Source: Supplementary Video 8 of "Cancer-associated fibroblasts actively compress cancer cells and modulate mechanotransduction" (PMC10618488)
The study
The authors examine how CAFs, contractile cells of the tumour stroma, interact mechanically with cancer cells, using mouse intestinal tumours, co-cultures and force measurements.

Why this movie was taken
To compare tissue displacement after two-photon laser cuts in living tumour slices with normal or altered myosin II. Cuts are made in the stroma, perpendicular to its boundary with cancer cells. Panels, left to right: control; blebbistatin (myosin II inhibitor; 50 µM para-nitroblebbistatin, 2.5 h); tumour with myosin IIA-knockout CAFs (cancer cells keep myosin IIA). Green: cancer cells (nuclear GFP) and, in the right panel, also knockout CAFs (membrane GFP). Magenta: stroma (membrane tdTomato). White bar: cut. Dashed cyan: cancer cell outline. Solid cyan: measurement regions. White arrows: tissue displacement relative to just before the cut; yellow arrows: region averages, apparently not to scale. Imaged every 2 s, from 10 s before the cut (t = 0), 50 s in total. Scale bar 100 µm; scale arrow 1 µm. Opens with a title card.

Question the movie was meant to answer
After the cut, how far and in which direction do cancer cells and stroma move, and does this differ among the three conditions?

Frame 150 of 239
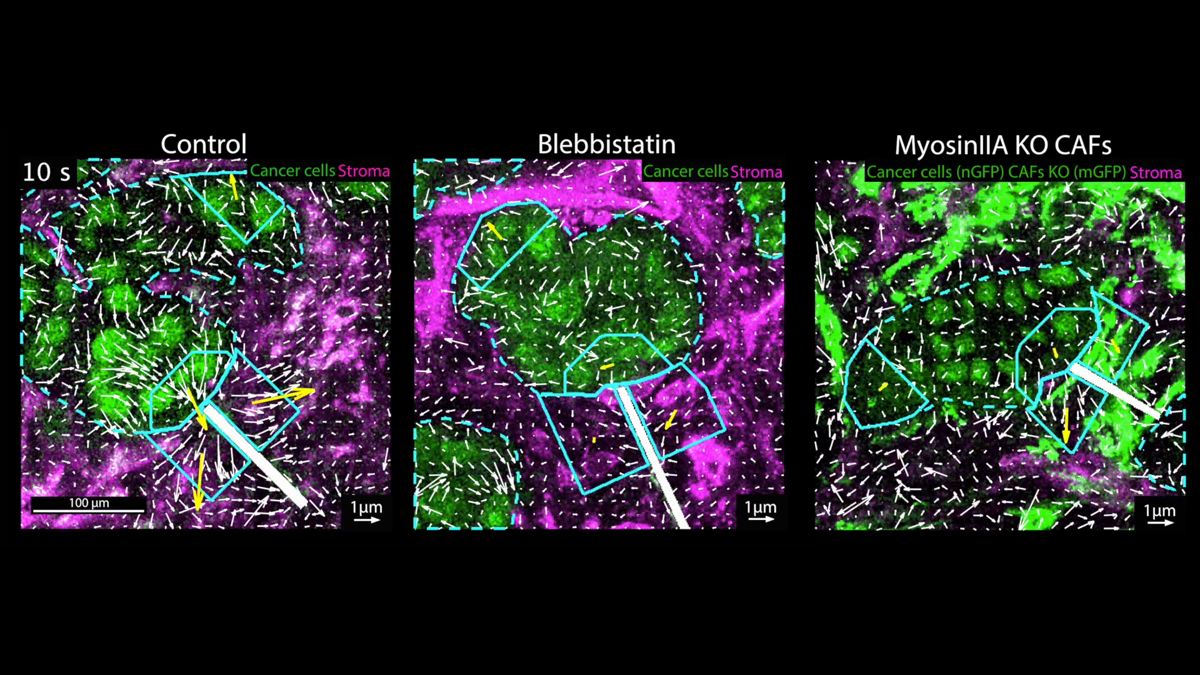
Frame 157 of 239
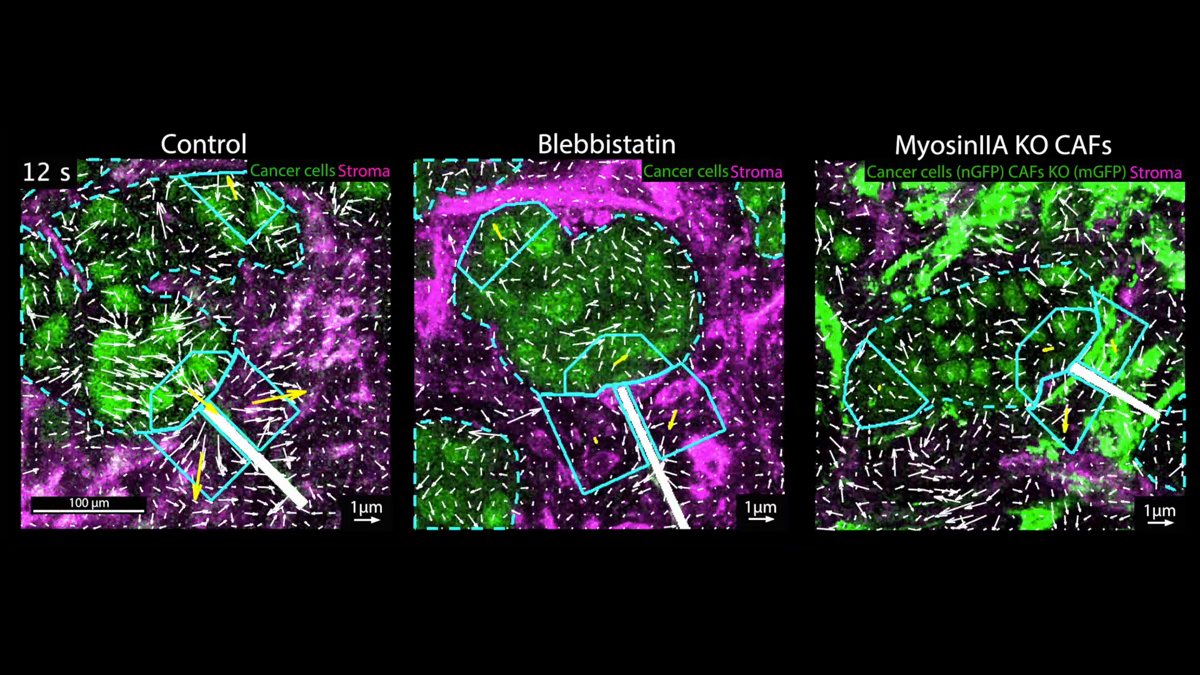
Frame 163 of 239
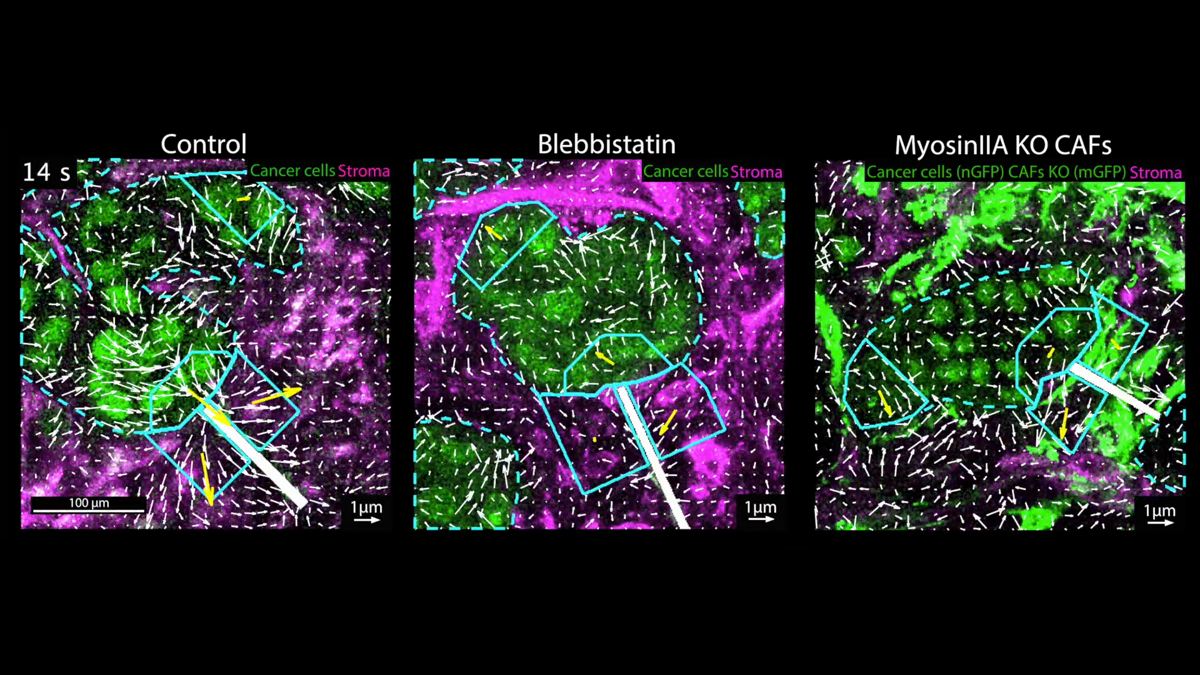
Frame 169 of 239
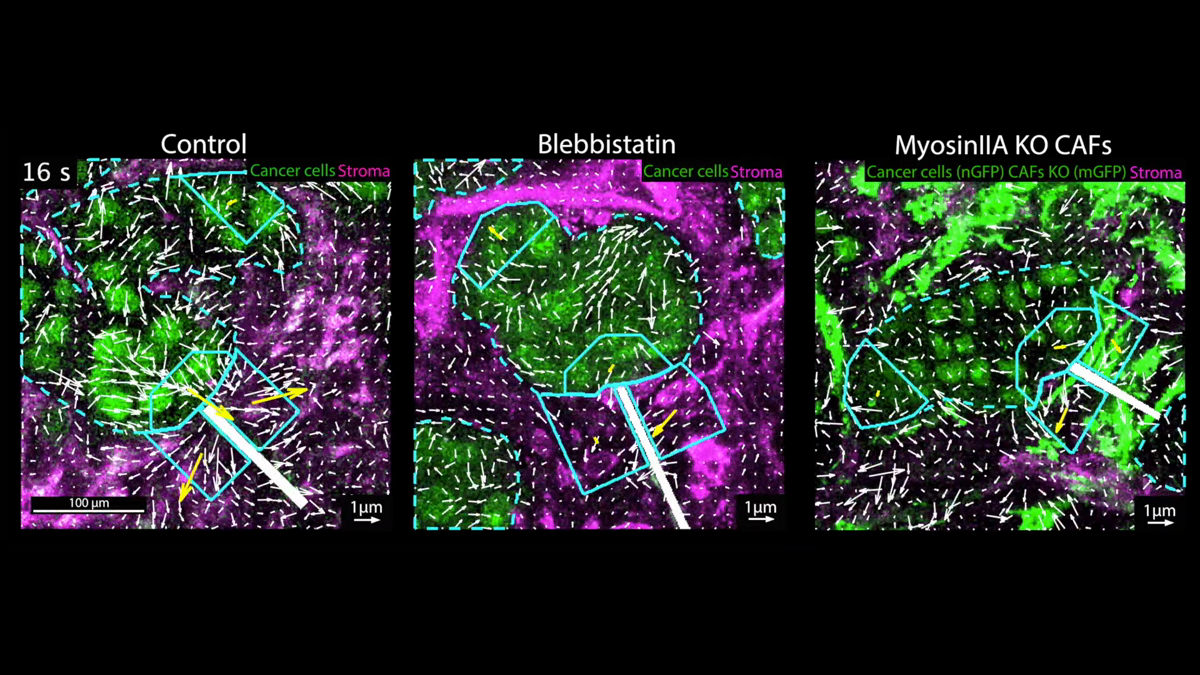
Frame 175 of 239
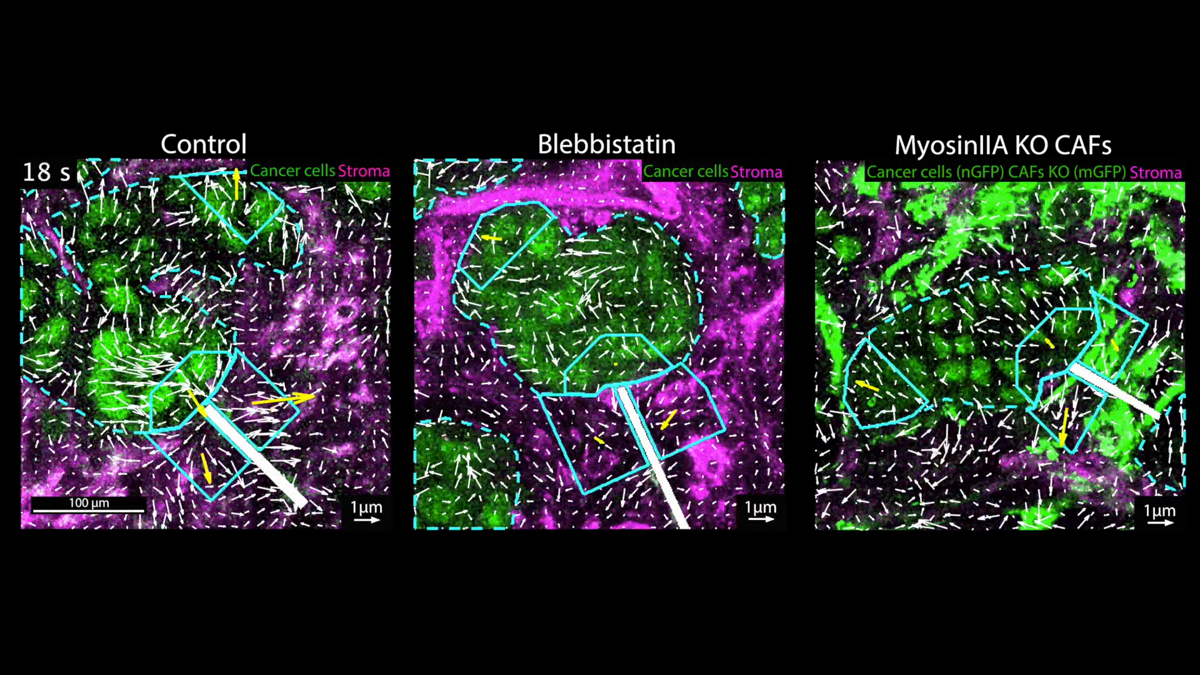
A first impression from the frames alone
Deeper cancer cells end up displaced more coherently than cells beside the opening. Seen: both stromal flanks are displaced by 2 s, but coherent cancer cell displacement deeper in the lobe builds from about 6 to 10 s. From 34 s the average at the cut is short while deeper cells keep long displacements toward the opening. Established: in a simple elastic or viscous body, relief at an edge is largest at that edge and decays inward. Inference: cells near the mouth may be jammed, anchored to remaining matrix or moving out of plane while deeper cells press up behind them. Alternatively, opposing paths cancel in the near-cut average. The movie shows one tumour, and clusters track noisily.

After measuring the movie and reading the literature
Tumour cells shift deep inside after a cut
In one of two mouse tumours cut in the same way, opening the surrounding contractile tissue let cancer cells about 50 to 115 micrometres inside drift towards the gap over roughly ten seconds, at least as far as the cells beside the cut; the other tumour did not show it and the cause is untested.

The result does not generalise on present evidence: it appears in 1 of 2 perpendicular control cuts. The other (Movie 7) shows at most 0.10 um at any depth, an in vitro cut decays inward, and one parallel tumour cut is only loosely similar. Cause is untested.

Within this tumour the first reader's observation holds. I recovered the drawn arrows by template fitting; their near-cut mean reproduces the authors' yellow arrow (r = 0.92-0.95). At 2-4 s cells within about 50 px of the mouth move toward it (0.27 um, against 0.11 um deeper). By about 10 s the lobe is moving, and at 30-40 s the toward-mouth component is 0.46+/-0.09 um at 28-52 px and 0.55-0.63 um from 52 to 130 px, with almost none in the innermost 28 px. Deep exceeds near in 15 of 16 time points from 10 s. Beyond the innermost nodes the rise with depth is within error, so the firm statement is that displacement does not decay. In pixels, 3 of 3 deep nuclear boxes shift more than 2 of 2 near ones, but these shifts are about four times the drawn arrows, unexplained, and far stroma shifts slightly too, so I use only the ranking.

The short late average beside the cut is mixed. Vectors cancel (magnitude 0.47, mean 0.11 um). Motion toward the mouth also falls (0.37 to 0.22 um). And low values sit mainly on GFP-poor tissue (0.09 dark, 0.46 bright), where tracking nuclear GFP should be weakest. Leaving out the innermost nodes, near and deep are nearly equal until 32 s and part only at 34-40 s. Single frames are noisy even before the cut: the near arrow reached 43 px at -6 s.

My reading, inferred, is that relief spreads inward over seconds and in-plane motion then stalls at the mouth; the convergence point retreats 20-25 px into the lobe. Jamming, anchoring, a returning flank, out-of-plane escape and weak tracking are not separated. One blebbistatin and one knockout slice show no deep motion toward the cut.

The paper reports motion toward the cut, plots slow near-cut rise and little motion far away, and prints interior arrows in Fig. 2a, but not the depth between. I found no published profile. The decisive test is depth profiles in the authors' 74 control cuts, without GFP-poor windows, plus z-stacks at the mouth.

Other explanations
1. Weak tracking in dark tissue at the mouth (main cause of the near deficit, 0.35). For: 0.09 um on dark and 0.46 um on bright near nodes; Spearman of toward-motion with green in the lobe 0.41; displacement of cancer cells is measured in GFP with 16-px windows. Against: bright near nodes are still below bright deep nodes (0.46 vs 0.67), though distance and brightness are confounded; near nuclei registered directly move less (2 of 2 boxes).
2. Out-of-plane motion near the mouth (0.15). For: convergence must go somewhere. Against: no visible change in near green intensity, but that signal is noisy (98-123), so not excluded.
3. Cancellation in the region average (contributes; seen). For: magnitude 0.47, mean vector 0.11 um at 34-40 s. Not the whole cause: the component toward the mouth also falls, 0.37 to 0.22 um.
4. Noise, drift or focus (0.1). Against: uncorrelated pre and late fields, no intensity step. For: large single-frame pre-cut excursions and a shift of about 0.7 px in far stroma by registration.
5. A property of this lobe alone, such as its shape, local residual stress or bright deep nuclei (0.35 as the reason it does not repeat). For: absent in the other perpendicular control cut. Against: nothing measured here.

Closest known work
Nearest, opened: PMC10618488 (source paper). Same: motion toward the cut, slow rise near it, interior arrows in Fig. 2a. Left as new: one tumour in which displacement does not fall with depth over about 115 um and deep cells lag near ones by a few seconds.
Opened (passages): PMC8726498, model of confined tumour growth; says cutting or slicing releases stored stress faster than a cell cycle; no displacement map after opening a capsule.
Search results only, not opened: PMC10843330 (fly wing, short-time mechanics), PMC6329783 (spheroids with tensional skin and compressed interior), PMC11042661 (residual stress in mouse brain).
Searches returned no tumour-slice displacement-against-depth profile; titles and abstracts only, so weak evidence of absence.

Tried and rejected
Deep nuclei brightening as a focus shift: rejected, intensity between arrows is flat.
Reference-frame noise as the whole cause: rejected.
Registration of nuclei as an overlay artefact: static synthetic overlays, with and without JPEG chroma subsampling and at four mask widths, give at most about 0.24 px per axis. Video inter-frame compression was not modelled; the ~4-fold excess over drawn arrows is unresolved, so absolute distances are not used.
Stromal flank registration: unstable (correlation down to 0.72), not used.
Hand-drawn outlines in other panels overrun the cancer edge, and the white bar confuses nodes beside it (for example blebbistatin 0-28 px, 0.37+/-0.17 um), so 0-28 px bins there are unreliable.
No further test could be run at the final check: all 40 calls were used.

